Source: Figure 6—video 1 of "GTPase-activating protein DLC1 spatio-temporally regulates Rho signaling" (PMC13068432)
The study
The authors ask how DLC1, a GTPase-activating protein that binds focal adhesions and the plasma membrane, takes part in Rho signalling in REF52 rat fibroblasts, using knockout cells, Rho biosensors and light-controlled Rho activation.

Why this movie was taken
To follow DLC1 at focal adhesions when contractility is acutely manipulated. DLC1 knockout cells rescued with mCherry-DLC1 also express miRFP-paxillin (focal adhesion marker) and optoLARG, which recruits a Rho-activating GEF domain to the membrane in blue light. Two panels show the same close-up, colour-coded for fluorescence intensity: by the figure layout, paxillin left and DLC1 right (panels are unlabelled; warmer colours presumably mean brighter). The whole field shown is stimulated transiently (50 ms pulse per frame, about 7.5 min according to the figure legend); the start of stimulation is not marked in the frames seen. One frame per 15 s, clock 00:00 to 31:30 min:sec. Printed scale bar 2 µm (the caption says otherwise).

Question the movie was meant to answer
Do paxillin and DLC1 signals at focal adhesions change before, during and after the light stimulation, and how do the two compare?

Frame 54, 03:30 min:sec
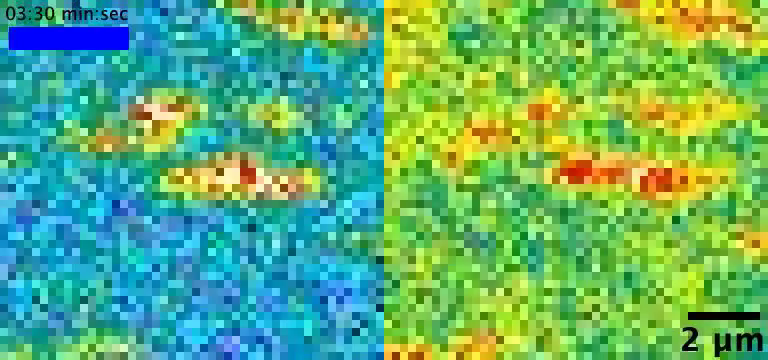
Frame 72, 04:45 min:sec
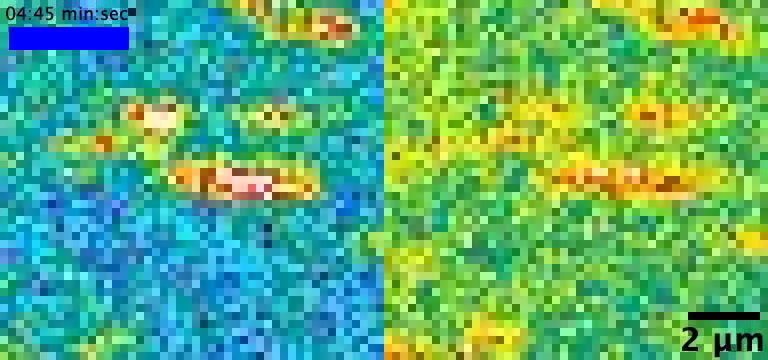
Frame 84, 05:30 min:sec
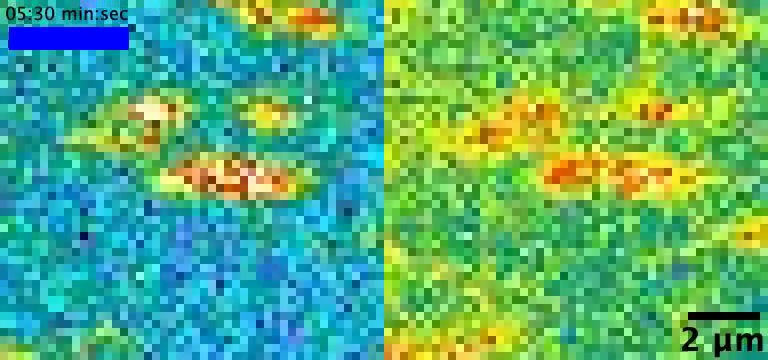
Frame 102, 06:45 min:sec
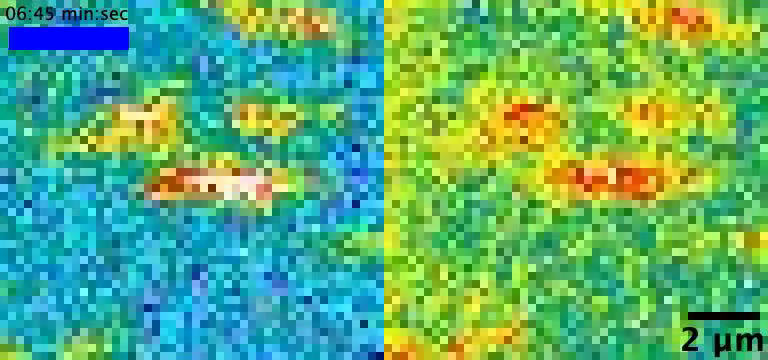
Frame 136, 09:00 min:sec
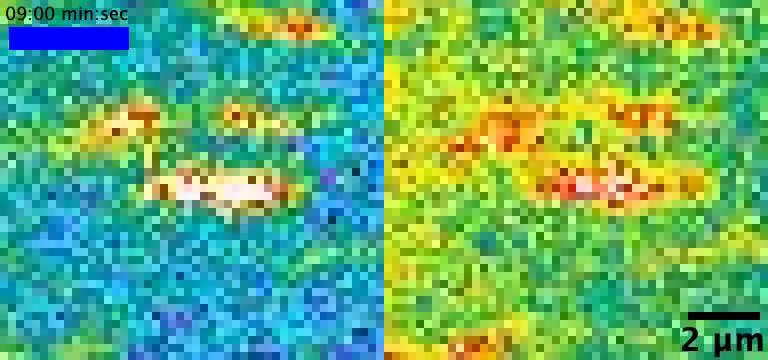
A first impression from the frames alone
DLC1 may follow adhesion loading with a delay of several minutes on both the rise and the fall. Seen: paxillin rises from about 02:30–03:00, whereas DLC1 dips and rises only from about 07:00. Paxillin falls at about 13:00–13:30, whereas DLC1 stays high and declines from about 17:00 onward. The lag is about four minutes in both directions, so plotting DLC1 against paxillin would give a loop rather than a straight inverse line. Inference: two processes may be superimposed, slow DLC1 loading that tracks adhesion growth and a fast tension-dependent gate that holds DLC1 down during contraction and releases it at light-off. That would explain both the recovery during sustained light and the overshoot afterwards, which a pure force-release model does not. For Rho control it would be delayed negative feedback that outlasts the stimulus.

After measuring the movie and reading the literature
DLC1 trails paxillin by minutes at stretched adhesions
In one cell made to contract with light, the Rho brake DLC1 left two of four adhesion sites about four minutes after paxillin did, and at the best-measured one it first dropped and then returned while the light was still on.

What is missing comes first: all decoded data are from one cell and one light pulse, tension was not measured, and pulse length, FRAP and a quantified no-light control could not be tested here. The mechanism therefore stays open.

DLC1 is a brake on Rho that sits in focal adhesions by binding folded talin. Here Rho is switched on by light for about ten minutes (marker 01:30-11:30; the legend says 7.5). The first reader suggested that DLC1 follows adhesion growth with a delay of several minutes in both directions.

The timing is real where it could be measured. Colours were converted to an intensity index, the sliding central adhesion tracked and nearby background subtracted. There paxillin rises at about 2-3 min. DLC1 dips at 2.7 min, then rises at 6.8 min (6.6-7.05) with the light still on. Paxillin falls at 15.4 min and DLC1 at 20.0 min. The left pair shows the late departure, 12.2 versus 15.8 min, but its rise could not be timed. So the late fall holds at 2 of 4 sites and the late rise at 1. The upper-right spot is too noisy, and a fixed box at the top right shows DLC1 falling without recovery. At the central adhesion, instant paxillin explains 8% of DLC1 variance; paxillin four minutes earlier plus a light-dependent loss explains 69%. Synthetic movies returned known lags within about 0.75 min.

DLC1 is clipped at its peak. DLC1 background steps up after light-off, and at the left and upper regions it rises during light, though not below the central adhesion at 6.8 min.

Fast loss combined with slow accumulation fits, and the second stimulated adhesion in Fig 7B also has DLC1 peaking late, without a clear dip. But the rupturing adhesion in Fig 7-S1 loses DLC1 throughout the light, and the force-release model survives if tension fell during the pulse as the adhesion slid and grew. Published talin and DLC1 kinetics are of the order of seconds, so a four-minute delay would need slow remodelling of binding sites. Delayed Rho inhibition is untested; the authors argue for positive feedback.

The source plots these data: Fig 7D, two adhesions, has DLC1 peaking three to five minutes after paxillin. The text calls the changes simultaneous and the scheme is a mirror image. Neither the lag nor the in-light return was discussed in the passages I read. Nearest elsewhere is talin-DLC1 binding imprinted after tension is removed (PMC12412656). I score this as a confirmed, under-discussed timing feature from one cell.

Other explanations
1. Pure force release and rebinding (the authors' model): DLC1 falls with tension, returns on relaxation. For: dip at light onset and extra rise after light-off; no recovery in the ruptured adhesion. Against: at the central site DLC1 rises at 6.8 min with light on and paxillin still high. It survives if tension there had already dropped, through sliding (about 8 px), load sharing over a larger area or actuator adaptation. Tension was not measured. About 0.35.

2. Instant paxillin tracking plus a gate, no true lag. For: R2 0.52 at the central site, and it can mimic a loop. Against: DLC1 falls 3.6-4.6 min after paxillin at 2 of 4 sites; at the left pair the fit (0.60 vs 0.67 for lag plus gate) needs weights of the wrong sign. About 0.1.

3. Optical or cytosolic change (focus, thickness, local DLC1 concentration). For: DLC1 background steps up at 12.6 min, and left and upper regions rise during light. Against: no step below the central adhesion at 6.8 min, and local background is subtracted. Explains part of the overshoot and perhaps part of the left-pair rise. About 0.1 for the whole pattern.

4. Display saturation or decoding artefact. For: heavy clipping. Against: the synthetic control bounds the timing error to about 0.75 min. Less than 0.05.

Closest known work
NEAREST: PMC13068432 (source, opened): same cell and data; plots dip, rebound and later DLC1 peak, read as inverse, force-dependent binding. Left as new: the measured lag (2 of 4 sites on the fall, 1 on the rise) and the in-light return, which I did not find discussed.
- PMC12412656 (opened): talin-DLC1 binding 'imprinted' after tension is removed; DLC1 displaced by RIAM returns within seconds. Shares the idea of memory in DLC1 binding; differs in cell type, stiffness as input and no minutes-scale loop against paxillin in the passages read.
- PMC6054372 (opened): preventing talin R8 unfolding raises the immobile DLC1 fraction, and paxillin also depends on R8; negative feedback in adhesion maturation. No acute contraction-release time course of DLC1 against paxillin in the passages read.
- PMC5477492 (opened): optogenetic LARG contraction and relaxation in fibroblasts; adhesion morphology and vinculin mostly unchanged. Same type of actuator; no DLC1 in the passages read.
- PMC4938799 (abstract only): paxillin LD motifs and DLC1 bind the same talin R8 surface, so competition could contribute.
- PMC11112125 (abstract only): DLC1-YAP feedback through adhesion turnover, a different mechanism.

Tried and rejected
- First scripts failed on a missing module and on memory; redone.
- The decode is imperfect because chroma is smeared by compression; full and chroma-weighted decodes gave similar midpoints, apart from the paxillin rise (2.3 vs 3.3 min).
- Logistic fits that hit window limits (left-pair DLC1 rise, upper-right spot, second central DLC1 rise) were not used.
- A simple inverse line was tested and rejected (R2 0.08).
- I suspected the whole DLC1 rise was background or focus. Below the central adhesion only the step after light-off is shared; left and upper regions also rise during light.
- fig5-video1 was opened but has no DLC1 or paxillin channel.
- Searches of titles and abstracts for delayed DLC1 recruitment or hysteresis found none.

